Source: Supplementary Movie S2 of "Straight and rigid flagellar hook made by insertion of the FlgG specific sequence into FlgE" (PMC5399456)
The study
The hook is a short tube, built of the protein FlgE, that joins the rotary motor in the Salmonella cell envelope to the long helical filament. The related protein FlgG builds the rod, the drive shaft. The authors insert an 18-residue FlgG-specific sequence (GSS) into FlgE, between Phe-42 and Ala-43, and test what this does to the hook and to the cells.

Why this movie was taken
It shows the mutant strain MME1001 (flgE+GSS) swimming freely in liquid motility medium; a companion movie shows wild type (SJW1103). Cells were grown to late exponential or early stationary phase. Cell bodies and flagellar filaments are both stained with the same Cy3 reactive dye, shown in greyscale, so brightness reports dye and not a specific protein. Wide-field fluorescence microscope, 150x oil objective, EMCCD camera, single panel. No clock or scale bar is visible in the frames supplied, and frame interval and pixel size are not stated; some of the 100 frames are repeats.

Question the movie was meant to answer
How are the flagellar filaments arranged around the cell body, and how does the cell move, when FlgE carries the insertion?

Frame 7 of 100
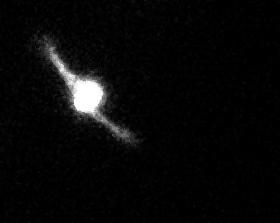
A Salmonella cell swims by turning several long helical filaments, each driven by its own rotary motor in the envelope. Torque passes through the rod, which is straight and stiff, and then the hook, which in wild type bends easily while transmitting rotation. That universal joint lets filaments rooted all around the body swing toward one pole and, with motors turning counterclockwise, wrap into a single pushing bundle; a switch to clockwise loosens the bundle and the cell tumbles. Here FlgE carries the rod protein's GSS, so the experiment asks whether a more rod-like hook, probably stiffer, still allows bundling.

At this moment the cell does not have all its filaments in one trailing bundle: two dyed filament groups leave roughly opposite sides of the body, the broader, brighter one perhaps holding more filaments. Neither shows clear helical waves, probably because rotation blurs them during the exposure. The body looks nearly round rather than rod-shaped, so it may be tilted toward the viewer; with its dye signal saturated, I cannot say whether the filaments arise at poles or sides. Hooks that resist bending would explain the opposed arrangement, but so could a tumble or two ordinary bundles, and one frame shows no swimming.

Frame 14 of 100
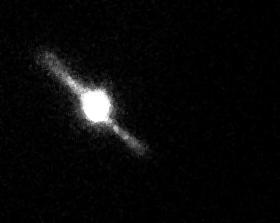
The cell keeps its two filament groups on opposite sides of the body throughout, and they never merge into one trailing bundle. Their angles shift slightly, bringing them closer to a straight line. This persistence makes a brief tumble less likely, though the unknown frame interval prevents ruling one out. Each group stays fairly compact, so some filaments may still bundle locally even if they cannot all gather on one side.

Body and filaments move together by less than half a body width, toward the thinner group. Left-handed filaments turning counterclockwise push on the body, so opposed groups would largely cancel, leaving slow net movement away from the stronger, probably brighter, group. Drift could produce the same small shift. The body outline and filament sharpness fluctuate, with a brief side bulge of the body, suggesting that the cell wobbles or rolls against rotating filaments, although focus changes may contribute. Stiff hooks remain a plausible cause, not a demonstrated one.

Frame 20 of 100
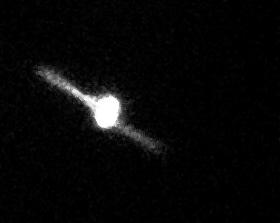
The cell still has two opposed filament groups, and the whole assembly now swings round by roughly ten degrees without either group folding over to join the other. Both groups turn together with the body, which fits slow reorientation by unbalanced thrust or Brownian rotation better than a rearrangement of filaments. The body again moves less than half its width toward the fainter group, so net propulsion remains weak or absent.

The body also seems to roll: a short bright projection shows on one flank, disappears, then shows about three frames later on the opposite flank, where the earlier bulge stood some seven frames before. The apparent base of the fainter group crosses from flank to flank over the same frames. Torque balance requires the body to turn against its filaments, and one turn in about seven or eight frames would fit, although the rate cannot be put in seconds. The projection could be a filament base or a tilted end of the body.

The brighter group now forks where it meets the body, so probably at least two filaments converge into it. Local bundling therefore seems possible with GSS hooks, even while the cell fails to gather all its filaments on one side.

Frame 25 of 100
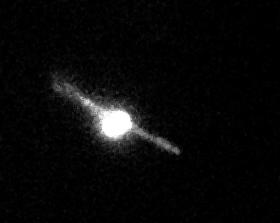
The cell still carries opposed filament groups and now creeps roughly along their shared axis, toward the group that was fainter. The body advances about half its width, mostly in the latter part of the interval, and both groups travel with it at nearly the same angle. Partly cancelling thrust would give such slow movement, with the trailing group pushing slightly harder, but drift remains possible.

The leading group sharpens into a narrow strand while the trailing group dims and blurs, so the cell is probably tilting through the focal plane. My earlier reading of brightness as filament number is therefore weak: focus alone could account for much of the difference. The trailing group's end briefly looks split, supporting more than one filament there.

The body outline changes from elongated to nearly round, and a knob appears briefly on one flank. This fits continued rolling or wobbling, as expected if motors still transmit torque through the GSS hooks, although filament rotation itself is not resolved.

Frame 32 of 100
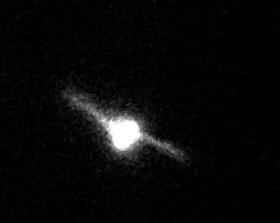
The cell keeps its two opposed filament groups and still makes little headway. The body first edges toward the leading group, then slides mostly across the filament axis, ending just under half a body width away. As it slides, the leading group's apparent attachment moves to the opposite flank. A similar sideways step came with the same change of attachment shortly before, so the body is probably swinging about the filament axis as it rolls. Drift or Brownian motion alone would not be expected to keep step with the attachment.

The body narrows and lengthens crosswise to the filaments, then rounds up, while a small projection shows on one flank and about four frames later on the opposite one, the same alternation as before. The leading group's angle shifts with this, by roughly ten degrees, and then largely returns. A tilted base carried round by the body would produce this, although the hooks may also swivel a little; neither group folds across to join the other. A stiff GSS hook remains plausible, though bending itself is unresolved.

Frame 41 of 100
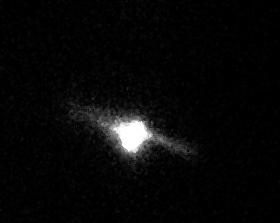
The cell still holds its two filament groups on opposite sides, but they do not stay fixed like one rigid rod. Starting nearly in line, they quickly kink to roughly 20 to 25 degrees off straight, then gradually realign as each group turns in the opposite sense. The shorter group's apparent attachment also moves toward one flank and back. A wobbling body carrying tilted filament bases could produce this in projection, as could limited bending of hooks or filaments, so the GSS hook need not be completely rigid.

The body lengthens across the filament axis and narrows along it, then bears a projection on one flank and ends up angular, with several corners. These are probably a rolling body and the bases of filaments not gathered into either group. The longer group dims and broadens, through defocus or loosening of its filaments. The cell shifts only about a quarter of a body width, toward the shorter group, so any propulsion stays too weak to separate from drift.

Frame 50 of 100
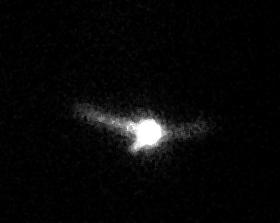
The cell keeps its two filament groups apart, but the shorter group now swings about its base largely independently of the other. It starts in line with the longer group, turns quickly at first, pauses, then turns further, about 30 degrees in all, while the longer group keeps almost the same angle, so a shallow V opens. A tilted base carried round by the body could give part of this swing in projection; otherwise the hooks or filaments bend. Either way the cell is not one rigid unit, yet the angle gained falls far short of folding one group over to join the other.

The body very probably rolls between the groups: a short projection shows on one flank, vanishes as the body narrows, appears on the opposite flank, then returns to the first after about seven frames. This keeps the earlier rhythm and passes through intermediate positions frame by frame, as expected of steady counter-rotation against turning filaments. The body also advances just over half its width toward the shorter group, with a stall midway while it swings sideways, so the unevenness probably belongs to the roll. The mean advance could be weak unbalanced thrust or drift.

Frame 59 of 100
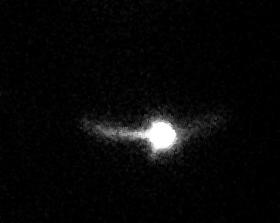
The cell keeps pushing from two sides, its filament groups now held in a shallow V, roughly 20 to 30 degrees off straight, rather than gathered into one bundle. Both groups turn by about 10 degrees in the same sense and the V hardly closes further, so the preceding swing was not the start of one group folding over to join the other.

The body repeats its roll: the flank projection disappears as the body narrows, shows on the opposite flank, then returns weakly to the first, again in about eight frames. The shorter group's attachment shifts from one flank to the other and back as the body's long axis rocks, which favours a tilted base carried round by the body over independent hook bending.

The longer group broadens, then ends sharper and curved, straight near the body and tilted farther out. Filament flexing, part of a helical wave or imperfectly bundled filaments could cause this, so the apparent bending need not lie in the GSS hooks. The body stalls while it swings sideways, then advances, about half its width in all, toward the shorter group. The stall repeats with the roll, so it probably reflects the swinging body; weak unbalanced thrust fits the net advance, though drift could add to it.

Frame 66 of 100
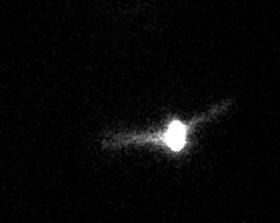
The cell still pushes from two sides, but now the longer filament group does more of the swinging. It turns about 10 to 15 degrees about the body while the shorter group turns about half as much in the same sense. The V first opens to roughly 15 degrees off straight, then returns to about 25, so it neither straightens for good nor closes into one bundle. The longer group also loses its curve, so that bend was transient and says little about the GSS hooks.

Early on, the longer group fans out from a bright stretch toward the body, and it is broad there again at the end. This supports several filaments with separate bases joining locally. The body meanwhile lengthens across the filaments, rounds up with a clear stub on the opposite flank, then lengthens across them again. This fits another part of the steady roll, with the stub probably a filament base, and the shorter group's attachment shifts flank as well.

The body advances about half its width toward the shorter group, fastest at the end. The cell has now kept that group in front while its axis turned, so net thrust from the longer group behind is likelier than a steady drift in one direction.

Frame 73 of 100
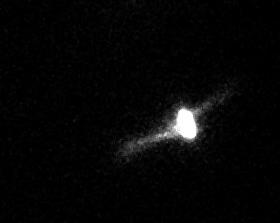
The cell still drives filaments on opposite sides of its body, and instead of gathering them it comes close to straight. The longer group turns gradually by nearly 20 degrees, while the shorter group swings about 15 degrees and returns. The V therefore holds at first, then opens within two or three frames until the groups are within about 10 degrees of parallel. Filaments pulled by flow into a common bundle should instead close the V, so this again argues against bundling across the body, whether stiff GSS hooks or something else prevents it.

Near the body, the longer group forks and its branches meet at a bright point, supporting local bundling of filaments with separate bases. Both groups briefly sharpen together, probably because the cell lies flatter in focus, and the shorter one then curves near its base. That shows some bend or helical shape, not necessarily in the hook.

A flank stub comes and goes as the body rounds and narrows, and the shorter group's base crosses to the other flank and back, consistent with the same roll. The cell shifts under one body width, obliquely toward the shorter group, with a pause. The pause and the sideways component recur with each roll, so they probably come from the body swinging about its filaments rather than from drift.

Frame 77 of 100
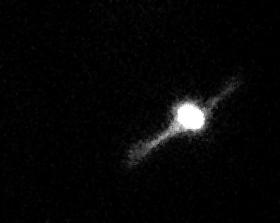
The cell turns as a near-straight two-ended assembly, with both filament groups rotating in the same sense. The longer group turns steadily by about 10 degrees; the shorter turns somewhat more at first, then falls partly back, ending nearly collinear with it. The shared part suggests whole-cell reorientation, by off-axis thrust or Brownian rotation, while the shorter group's extra swing and return fit its base being carried round by the roll. The GSS-hook cell still gathers no common bundle.

The body keeps its longer outline roughly across the filament axis when elongated, so both groups probably leave its long sides, although tilt could mislead. As it rounds up, a stub on one flank extends into a faint, thin projection, then vanishes. It may be an ungathered filament carried round by rolling.

The longer group has a broad base that narrows into one strand and spreads again at its tip, consistent with local bundling. The body moves only about a third of its width, obliquely toward the shorter group. The cell's heading has by now turned along with its filament axis, so slow propulsion, with the longer group behind, is more likely than steady drift; curved flow is not excluded.

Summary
Rotary motors turn Salmonella's helical filaments through hooks, whose bending normally lets peritrichous filaments gather into one pushing bundle. This cell, with the GSS in its hooks, kept two filament groups on opposite sides of its body from the first frame to the last. The groups were nearly in line around frame 41, opened to a shallow V of roughly 15 to 30 degrees around frames 49–71, and straightened again by about frame 80, never folding together.

The body rolled in a regular cycle of about eight frames, roughly nine turns between frames 7 and 77. A flank projection alternated sides about every four frames (18, 23, 26, 30; later 43, 47, 50, 54), and the shorter group's base crossed from flank to flank in the same rhythm. The body also swung sideways once per cycle, which explains the repeated stalls and side-slips. Counter-rotation against turning filaments is the likely cause.

Averaged over the roll, the cell moved steadily toward the shorter group, about four body widths in a straight line between frames 7 and 77. Its filament axis turned by about 85 degrees and its heading turned with it. Steady drift would not do this, although curved flow could. The longer group probably pushed harder against partial opposition.

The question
The filaments form two compact groups leaving opposite sides of the body, instead of one trailing bundle, and frames 7, 25, 41, 66, 77 and 100 all show it. The companion wild-type cell keeps one trailing bundle and crosses its field along a smooth path. Relative to visible filament length it goes about three times farther per frame, but neither frame interval is stated, so speeds cannot be compared firmly. One cell of each strain cannot represent a population, and filament rotation is not resolved. The movie does not measure stiffness; other work reports that FlgE with this insertion forms a straight, rigid hook (PMC6681337). In a model of peritrichous swimming, stiff hooks leave filaments splayed and the cell about five times slower (PMC6048115). Both fit this cell.

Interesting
First, the body, when clearly elongated, usually lies across the filament axis (frames 45, 69, 80 and 92), and it lengthens about twice per roll, as a rod turning end over end about that axis would. Filaments may project from the long sides on hooks that cannot bend toward a pole, so the cell travels broadside. Confidence is moderate, because the body is saturated and the twice-per-roll signal is weak. A separate membrane dye and three-dimensional imaging would test it.

Second, the longer group forks near the body (frame 61) and sometimes splits into two at its tip (frames 21, 84 and 93). Neighbouring filaments may bundle locally although opposite ones do not. Confidence is moderate to high that it holds more than one filament. Strobed high-speed imaging, with filament counts by electron microscopy, would test it.

Third, the V opened to the same side for about three rolls (frames 49–71), whereas a rigid V carried round by the body should flip sides every half turn. Something, either the hooks or the filaments near their bases, probably flexes during each turn, so the GSS hook may be stiff without being immobile. Confidence is low to moderate. High-speed imaging of labelled hooks, in smooth-swimming (cheY-deleted) and motor-paralysed (motA) GSS strains, would separate hook bending, filament bending and flow.

